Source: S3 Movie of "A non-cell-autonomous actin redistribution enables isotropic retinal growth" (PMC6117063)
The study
The authors measure cell number, cell shape, proliferation and tissue shape in the retina of zebrafish embryos, from about 20 to 48 hours post fertilization (hpf), to ask how growth and tissue shape are coordinated. At these stages the retina is a pseudostratified epithelium (PSE).

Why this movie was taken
It is an example of the live imaging used to measure cell cycle length. The embryo was injected with Hsp70::H2B-RFP DNA, a heat-shock-driven histone marker that labels the nuclei/chromatin of scattered cells (gray); no drug or mutation is mentioned. A red dot, added by the authors, marks the nucleus they followed by hand. Single panel, after a title card. The paper describes light sheet imaging at 5 min intervals for this analysis. The green clock is in h:min, with embryo age in hpf below it; the last frame reads 15:15 and 50.2 hpf. Scale bar 10 µm. The caption does not give the tissue orientation or identify the small bright spots.

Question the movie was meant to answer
Where does the marked nucleus go, when does it divide, if at all, and how much time passes between divisions?

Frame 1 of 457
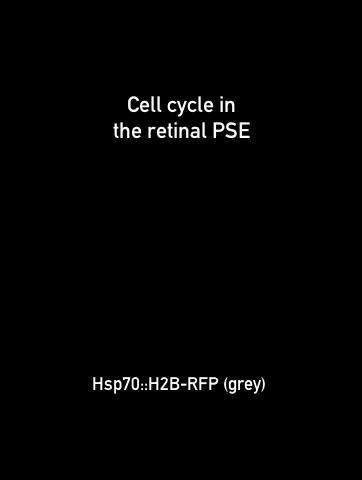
The retinal neuroepithelium of the zebrafish embryo is a single sheet of elongated progenitor cells, each spanning from the apical surface, facing the pigment epithelium, to the basal surface near the lens. Their nuclei sit at many depths, so the sheet is pseudostratified. In this tissue, other work shows that nuclei drift between these surfaces through most of the cycle, pushed largely by their neighbours, then move quickly and actively to the apical side in G2, driven by actomyosin. There the cell rounds up and divides, and the daughter nuclei move back among the others. Apical division keeps daughters integrated in the sheet while the packed depth provides room for more nuclei.

H2B-RFP is incorporated into chromatin, so it should report nuclear position, mitotic condensation and separation of sister chromatids, but not cell outlines. Because only scattered cells inherit and express the injected DNA, one nucleus can be followed in a crowd. The interval between two successive divisions along one lineage would give its cell cycle length. Counting back from the final clock, filming begins near 35 hpf, when some progenitors are already leaving the cycle to become neurons.

This frame is only the title card, so it shows nothing yet about the nucleus's position or cycle phase.

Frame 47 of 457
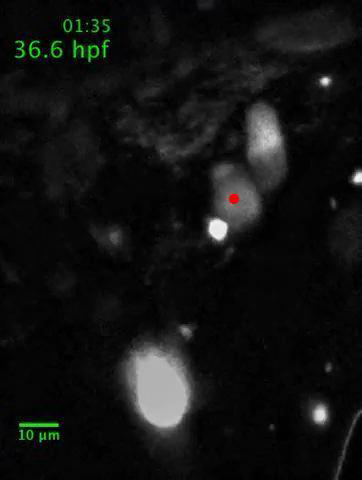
The marked cell appears to be in interphase and to be accumulating H2B-RFP. Its nucleus is barely detectable at 00:30 but clear by 01:05, and the neighbouring nucleus brightens with it. Probably both cells are still translating the histone after heat shock and loading it into chromatin, though a shift of the imaged plane could add to the rise, so this is no measure of cycle phase.

Both nuclei are elongated, as expected when progenitors are squeezed side by side. The marked one seems to slide along its neighbour, from almost alongside it to offset by roughly a nuclear length, mostly before 01:20. That fits the slow drift of interphase nuclei, but the whole field shifts too, and apical and basal sides are not yet identifiable. At 01:35 it looks broader, with a small lobe. Its chromatin remains diffuse, so this is not clearly mitotic rounding; deformation or an overlapping nucleus could explain it. No division has been seen, so the cycle interval has no starting point yet.

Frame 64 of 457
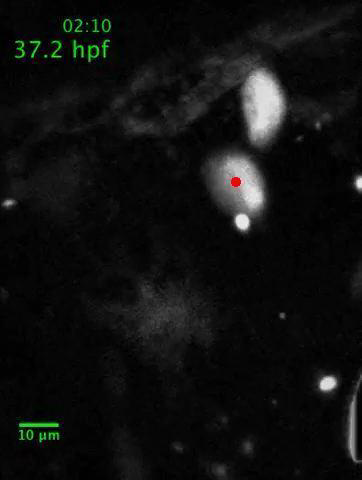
The marked cell stays in interphase. Its nucleus is a smooth oval again by 01:40, so the lobe at 01:35 was passing deformation or overlap rather than the start of mitotic rounding. H2B-RFP remains spread through the nucleus with no compact plate or separating chromatids. Both nuclei brighten further, especially after 01:50, consistent with continued histone loading, though the imaged depth also seems to change: the large nucleus deeper in the field disappears within a single 5 min step.

The two nuclei continue to move apart. Touching end to side at first, they are separated by a narrow gap at 02:10, their centres having gone from roughly 15 to 21 µm apart, with most of the net displacement by the neighbour. This slow, uneven slippage fits passive jostling better than a rapid G2 run. The marked nucleus is broader from 01:50 and brighter along one flank, perhaps through tilting, local squeezing or partial overlap with another nucleus; neither feature establishes its cycle phase.

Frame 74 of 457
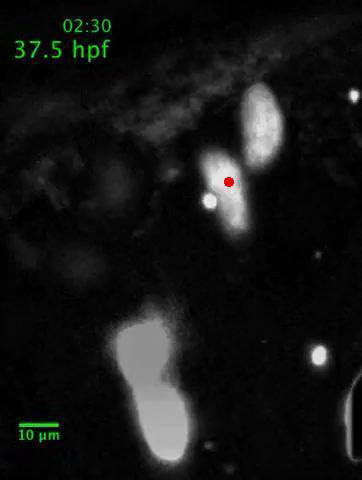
The marked cell remains in interphase, and its nucleus narrows and lengthens again instead of rounding for division. It is briefly bent at 02:25, then a slim oval of about 10 by 22 µm at 02:30, with H2B-RFP still spread through it. Its earlier broadening was therefore transient, consistent with crowding that reshapes a soft nucleus, or with tilt or overlap in the imaged depth. The small bright body shifts from the nucleus's end to its flank but remains unidentified, so it is not evidence of a separating chromosome.

The neighbour's separation also reverses: its near end now lies against the marked nucleus, and their centres are slightly closer, about 19 µm apart. Such back-and-forth movement supports passive jostling over directed G2 migration.

Farther into the tissue, a very bright body reappears between 02:10 and 02:30, becoming two-lobed. Probably one or two strongly expressing cells enter the imaged depth; saturation hides their chromatin, so the lobes cannot be called a division.

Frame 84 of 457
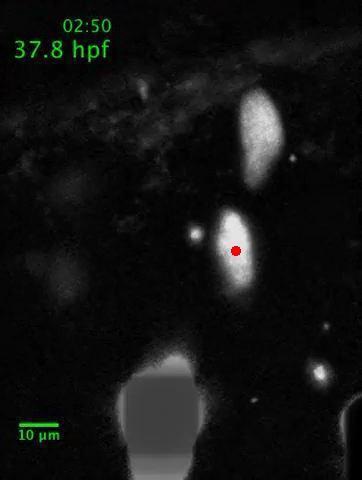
The marked nucleus now moves persistently along its own long axis, away from its neighbour and deeper toward the very bright cells. The distance between the two centres grows from about 19 to 29 µm in 20 min, more than in any earlier interval. Most of the gain comes in two steps, by 02:35 and by 02:50, with little in between. The field also shifts by a few micrometres, but that cannot explain the separation.

This run weakens my earlier case for purely passive jostling: it could be the start of actomyosin-driven G2 migration, which would put the apical surface ahead of the nucleus. A larger passive displacement remains possible, and only rounding at the far side would decide it. The nucleus is still a slim oval of about 10 by 21 µm with no condensed plate, so the cell has not visibly entered mitosis.

The neighbour lags and tapers toward the marked nucleus, probably squeezed by unlabelled cells. The small body detaches from the marked nucleus's flank, so it is a separate object.

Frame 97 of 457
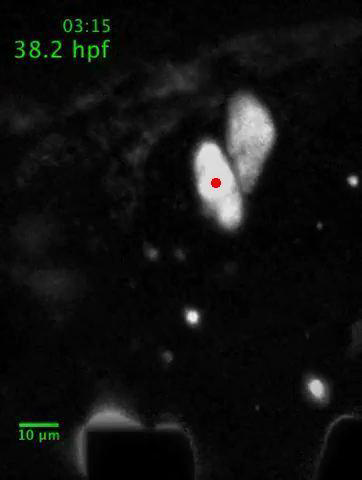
The marked nucleus reverses and runs back toward its neighbour, so I was wrong to offer the previous run as a possible start of G2 migration: it ended without rounding or division. The neighbour barely moves, while the distance between centres falls from about 29 to 14 µm. Most of this comes in one step of about 11 µm between 02:55 and 03:00, followed by slower sliding that leaves the two side by side.

At roughly 2 µm/min, this step is too fast for the slow drift seen earlier. It could be active, actomyosin-driven G2 migration, which would put the apical surface beyond the neighbour, or a release from crowding.

The nucleus then bends and tilts. An indentation lies near its leading end at 03:05, and a narrowed waist nearer its trailing end at 03:10, probably as it squeezes past unlabelled cells. It remains elongated, about 10 by 24 µm, so the lobed shape is not a division, although its brightness now obscures chromatin texture.

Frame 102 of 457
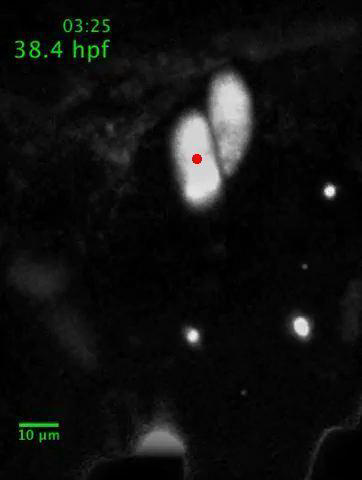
The marked nucleus has stopped running past its neighbour, and the two now sit flank to flank. Their centres stay about 13 to 15 µm apart, whereas the gap closed by 11 µm in one step around 03:00. Both shift together by several micrometres between 03:20 and 03:25, which points to movement of the tissue or the imaged depth carrying the pair rather than either cell transporting its own nucleus. Active G2 migration would be expected to continue to the apical surface and end in rounding, so this pause favours a release from crowding, though a stalled G2 run remains possible.

The marked nucleus also recovers its shape. The notch near its trailing end is still present at 03:20 but gone by 03:25, leaving a blunt oval of about 11 by 25 µm. That supports the earlier reading of a soft interphase nucleus temporarily indented by unlabelled neighbours, or of partial overlap. The neighbour narrows alongside it, perhaps squeezed too. Saturated H2B-RFP could mask early condensation, but neither nucleus rounds or splits, so no division starts the cycle measurement.

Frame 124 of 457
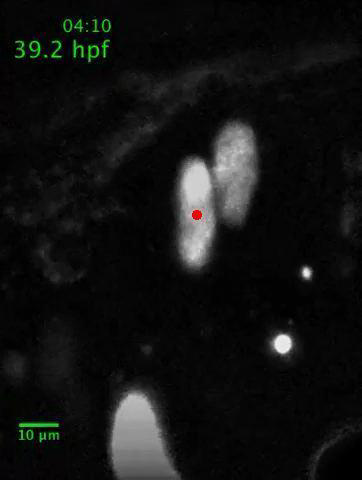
The marked cell is still in interphase, and its nucleus is moving by uneven slippage against its neighbour rather than resuming a sustained run. It slides ahead first: its centre moves about 9 µm between 03:30 and 03:40 while the neighbour's moves about half that, opening their separation to roughly 17 µm. The neighbour then catches up by 03:55, restoring about 14 µm. Over the interval both travel a similar distance deeper, and some of that is field shift because the faint tissue boundary moves the same way. This alternation further favours crowding over stalled G2 migration.

The marked nucleus ends slimmer and longer, about 9 by 28 µm, the opposite of mitotic rounding. Unlabelled cells probably squeeze its sides. The neighbour has a narrow, dim tail at 03:55–04:00 but is a plain oval again by 04:10, so that was transient squeezing or overlap. The brighter patch in the marked nucleus moves from its deeper end to its opposite end without forming a plate; tilt or overlap in depth is likelier than condensation. No division has occurred.

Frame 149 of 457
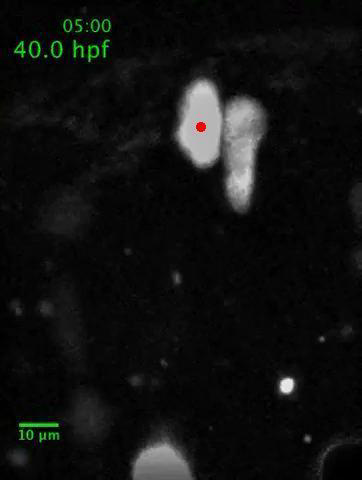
The marked nucleus now runs toward the faint tissue boundary, overtaking its neighbour. Until 04:40 it moves little and their lengthwise offset shrinks only slightly. It then gains about 15 µm on the neighbour by 05:00, roughly 10 µm of this in the last 10 min. Over the interval it travels about 22 µm and the neighbour only about 5 µm, so tissue drift cannot explain the run.

This accelerating movement weakens my earlier preference for crowding alone: it is probably active, actomyosin-driven G2 migration, making the boundary side the likely apical side. Release from crowding is still possible without visible mitosis.

The nucleus also shortens from about 29 to 23 µm and broadens to about 11 µm, which could precede rounding. Its H2B-RFP becomes uniformly saturated while the neighbour's stays textured, so chromatin may be compacting, though depth could contribute. No plate or split chromatin is visible. The neighbour bows, then becomes club-shaped, probably deformed by the passing nucleus or unlabelled cells.

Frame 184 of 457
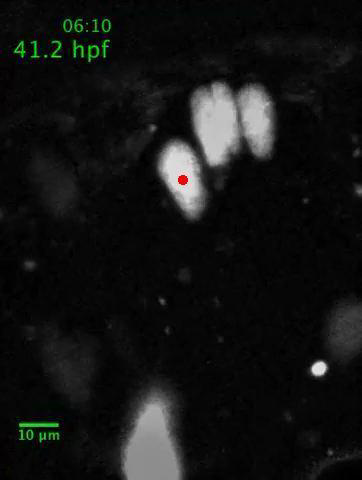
The marked cell divides at the apical side, so the run before 05:00 was most likely its active G2 migration and the boundary side is apical. The nucleus shortens by 05:10 and rounds into a knobbly body about 16 by 19 µm at 05:20, as chromosomes condense. At 05:25 two compact, bright chromatin masses lie about 15 µm apart, side by side near the boundary, each about a third to under a half of the parent's area. Anaphase therefore falls between 05:20 and 05:25, with the sisters separating mainly along the apical surface so that both stay there, and the cell cycle measurement starts here.

The followed daughter lengthens from a squarish mass to a slim nucleus of about 9 by 17 µm by 05:35, as its chromatin probably decondenses, and moves about 14 µm basally by 06:10 while the others stay apical.

The neighbour is still in interphase at 05:25, with the marked cell's sister beside its apical end. The two overlap from 05:30, and the neighbour enters mitosis as a large, knobbly body at 05:35–05:45. At 05:50 a compact mass about 9 by 13 µm has split away from it, so it divides about 25 min after the marked cell. The wide, notched body left beside the marked daughter probably contains the sister and one of the neighbour's daughters, overlapping.

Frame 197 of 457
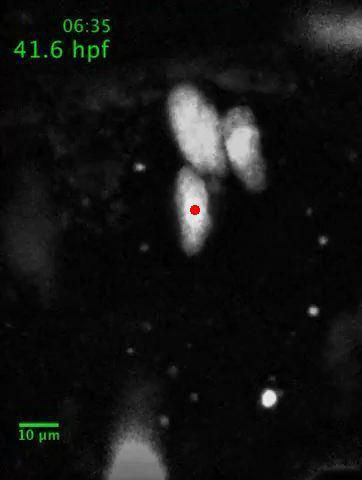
The marked daughter, 45 to 75 min after its division, continues to work its way basally as an interphase nucleus. At 06:10 it lies partly alongside the wide nuclear pair; by 06:30 it is just basal to that pair, having travelled about 11 µm. It then shifts back about 3 µm by 06:35. The movement is stepwise and partly shared with its neighbours, whereas its net gain on the pair is about 6 µm. That fits passive displacement as nuclei crowd the apical side, though active basal transport is not excluded.

The nucleus also slims to about 8 by 20 µm, and its H2B-RFP becomes mottled, consistent with decondensed chromatin, although changing depth could contribute.

The pair's apical cleft deepens at 06:15–06:20, which strengthens the reading of two nuclei; its closure afterwards is probably overlap rather than fusion. Counting these two, the adjacent nucleus and the marked one gives four, as expected after the marked cell and its neighbour each divided once. The marked cell's sister is probably one of the wide pair, but overlap hides which.

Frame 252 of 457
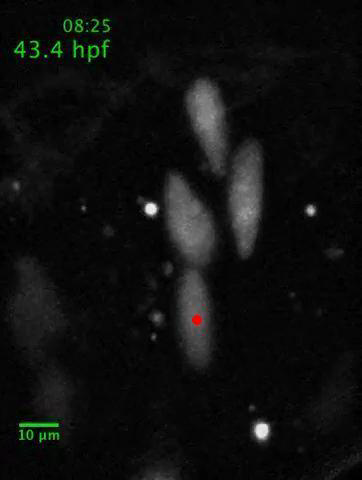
The marked cell stays in interphase about three hours after its division, and its nucleus travels deep into the basal part of the sheet. After hovering with little net gain until 07:30, it moves about 28 µm basally by 08:25, roughly 0.5 µm/min. The most apical nucleus stays near its surface, so this is not simply whole-tissue drift. The pace is slower than the fastest pre-mitotic steps and fits crowding-driven return. Its persistence could also mean active translocation, for example of a newborn ganglion cell; a second division would argue against a neuronal fate.

The wide body separates into two nuclei at 06:50, supporting overlap rather than fusion. Four labelled nuclei then spread through the depth, the two extreme ones ending about 49 µm apart, as pseudostratification requires. All look longer, the marked one about 26 by 9 µm, consistent with growth or squeezing. Their H2B-RFP dims together without division, probably through bleaching or histone turnover after the heat-shock pulse, so it gives no cycle phase.

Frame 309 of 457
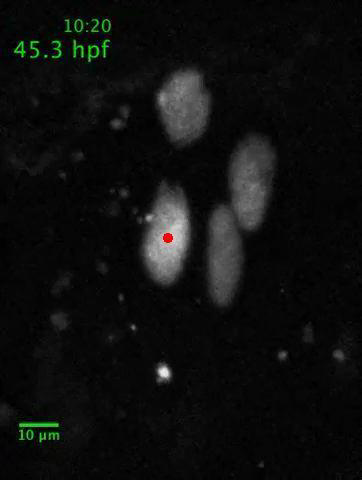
The marked cell is still in interphase nearly five hours after its division, but its nucleus has turned back toward the apical side. After sinking slightly more by 08:40, it climbs about 25 µm by 10:20, slowly at first and fastest, near 0.5 µm/min, between 09:40 and 10:00. Two labelled nuclei move about 15 µm basally from 09:00 while it rises, so tissue drift cannot explain the climb. This exchange fits crowded nuclei displacing one another and is slower than the pre-mitotic run.

The return weakens my suggestion of a newborn ganglion cell, whose nucleus would be expected to remain basal. The nucleus also widens from about 9 to 12 µm and brightens relative to its neighbours, perhaps as it grows toward G2, though tilt or depth could contribute. Its H2B-RFP shows no condensed plate.

The nucleus just apical to it apparently makes a faster run, about 24 µm between 08:40 and 09:00, probably G2 migration. It then stays apical and broadens without visible division, so its phase remains uncertain.

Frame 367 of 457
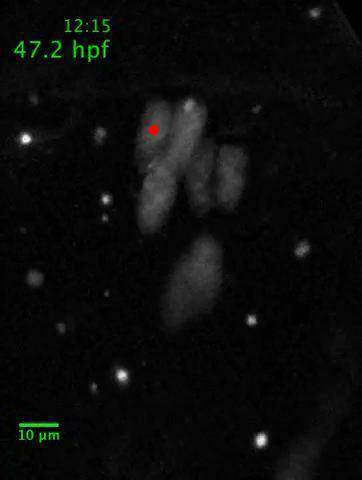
The marked cell probably completes its G2 migration and divides a second time. Its nucleus moves about 32 µm apically between 10:20 and 10:40. Two labelled neighbours also rise, by roughly 13 and 27 µm, so field shift contributes, but overtaking them suggests active, actomyosin-driven transport. At 10:55–11:00 the nucleus is round, about 13–15 µm across; at 11:05 the mark sits on a compact, bright, squarish mass of about 10 by 11 µm, much like the first daughter at 05:25. Division therefore probably falls at 11:00–11:05, giving a cycle of about 5.6–5.8 h, which would rule out my newborn ganglion cell suggestion. Elsewhere zebrafish retinal progenitors take 4–11 h (PMC2791877). The sister is hidden by overlap, so separation is not seen directly.

The labelled neighbours divide in the same wave. The apical one shows a ring of condensed chromatin at 10:25, becomes a compact bright mass at 10:35 and is replaced by a slim nucleus by 10:40. Another is round and knobbly at 11:05 and resolves into two by 11:50. At least six nuclei are present by 12:15, from four.

From 11:05 to 11:30 another nucleus overlaps the followed one, then slides basally clear by 11:35, leaving the followed nucleus dim. This dimming is not division, but the marked nucleus was about twice as bright as its neighbours at 10:20, so the identity of the followed daughter rests on the authors' tracking. One nucleus leaves the crowded apical cluster, sinking about 14 µm between 11:10 and 11:20.

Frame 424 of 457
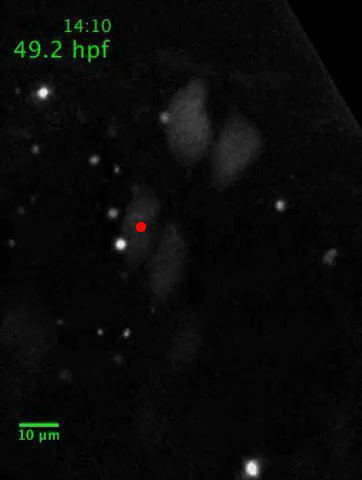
The marked daughter lingers apically and then returns toward the basal side, without visibly dividing again in the roughly 3.1 h since its probable second division. Its nucleus gains little net depth until 13:20, then bobs about 8–10 µm basally and partly back, returning close to its starting depth by 13:45. Only then does it descend steadily, travelling about 16 µm between 13:50 and 14:10. Two neighbours stay apical during that last step, so tissue drift cannot explain it.

At about 0.8 µm/min the descent is faster than the return after the first division. It could be a release from apical crowding, which the bobbing also suggests, but active basal transport, perhaps in a cell leaving the cycle to become a neuron, is not excluded. Position alone cannot tell them apart.

Around 13:10–13:15 the nucleus is plump, about 12 by 15 µm, but its H2B-RFP is smooth and dim, it becomes oval again, and no new nucleus appears beside it, so this was probably not mitosis. A deep nucleus that looked broad at 12:15 resolves into two by 12:35, bringing the labelled group to about seven; overlap coming apart explains this without a new division. The whole group fades, probably through bleaching and histone turnover; the marked nucleus is especially dim at 14:10, perhaps because it has also changed depth.

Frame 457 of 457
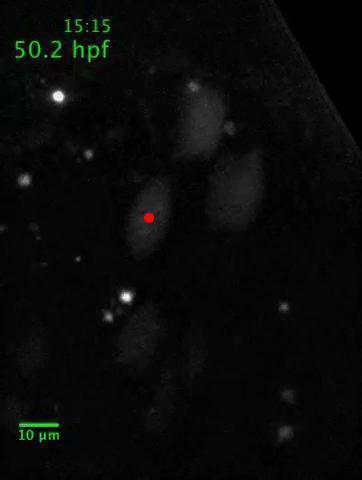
The marked daughter ends the movie in interphase, with its nucleus moving back and forth rather than settling basally. It hovers beside its basal neighbour until 14:40 and has edged apically by 14:45, then drops about 13 µm in one 5 min step, with the neighbour also sinking. By 14:55 it has climbed back about 12 µm, and it stays near that depth to the end while the neighbour remains deep. The two apical nuclei barely shift during these steps, so tissue drift cannot explain them.

At roughly 2.5 µm/min both the drop and the climb are fast enough for active transport. The climb stops short of the apical side, though, and the nucleus stays oval, about 9 by 20 µm, without condensed chromatin. A brief push and release among crowded nuclei is therefore at least as likely. The reversal weakens the case for a neuron moving basally, without excluding it. The nucleus brightens again by 14:20, so its earlier dimness was partly depth.

Filming ends only about 4.2 h after the probable second division, less than the preceding cycle of about 5.6–5.8 h. The absence of another division therefore does not show cell cycle exit; this lineage yields one interval.

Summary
Retinal progenitors keep their nuclei at many depths, so a crowded single sheet can hold many cells, and they bring them to the apical surface to divide. The H2B-RFP-labelled cell spent its first five hours in interphase, its nucleus slipping, bending and reversing among its neighbours. It then ran about 22 µm toward the tissue boundary by 05:00, rounded by 05:20 and split into two compact chromatin masses about 15 µm apart by 05:25. This identifies the boundary side as apical.

The daughter's nucleus moved basally, slowly at first and then about 28 µm between 07:30 and 08:25. It turned back, ran about 32 µm apically between 10:20 and 10:40, rounded by 10:55–11:00 and probably divided by 11:05. The next daughter sank by 14:10, made a fast drop and return between 14:45 and 14:55, and stayed in interphase.

Known actomyosin-driven G2 migration probably explains the pre-mitotic runs, and crowding many of the slower movements, but neither force was measured.

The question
The movie largely answers. The marked nucleus travels repeatedly between apical and basal positions. It divides once between 05:20 and 05:25 (about 40.3 hpf), with both daughters visible. It probably divides again at the apical side between 11:00 and 11:05 (about 46 hpf), supported by rounding followed by a compact bright mass. The interval is therefore about 5.6–5.8 h, within the 4–11 h known for these progenitors (PMC2791877). The second separation is hidden by overlapping nuclei, and the nucleus followed afterwards becomes dim although the cell had been the brightest of its group, so that division and the later path rely on the authors' tracking. One lineage gives no population average, and the last cycle is incomplete.

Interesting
1. The nucleus made a fast reversal long before mitosis, including about 11 µm between 02:55 and 03:00, and a similar one after 14:45. These could be release from crowding or aborted active runs. I am confident of the movement, not its cause. A cycle-phase reporter with myosin imaging or inhibition would help separate these.

2. The first neighbour divided at 05:45–05:50, about 25 min after the marked cell, and the next generation also divided close together: an apical neighbour at about 10:30–10:40, the marked cell at about 11:00–11:05, and at least one other by 11:50. The two founders could be sisters, be partly synchronised by heat shock, or coincide by chance. I am confident that the divisions cluster, not why. Longer lineage tracking, with a non-heat-shock marker as control, would test this.

3. Nuclei bent and developed waists while passing neighbours. The marked nucleus also went from about 9 by 26 µm at 08:25 to about 9 by 20 µm at 15:15. This could reflect soft nuclei under changing lateral pressure; confidence is moderate for the deformation and low for any trend, given tilt and cycle phase. Three-dimensional segmentation with membrane and lamin markers, and altered lamin levels, would test it.

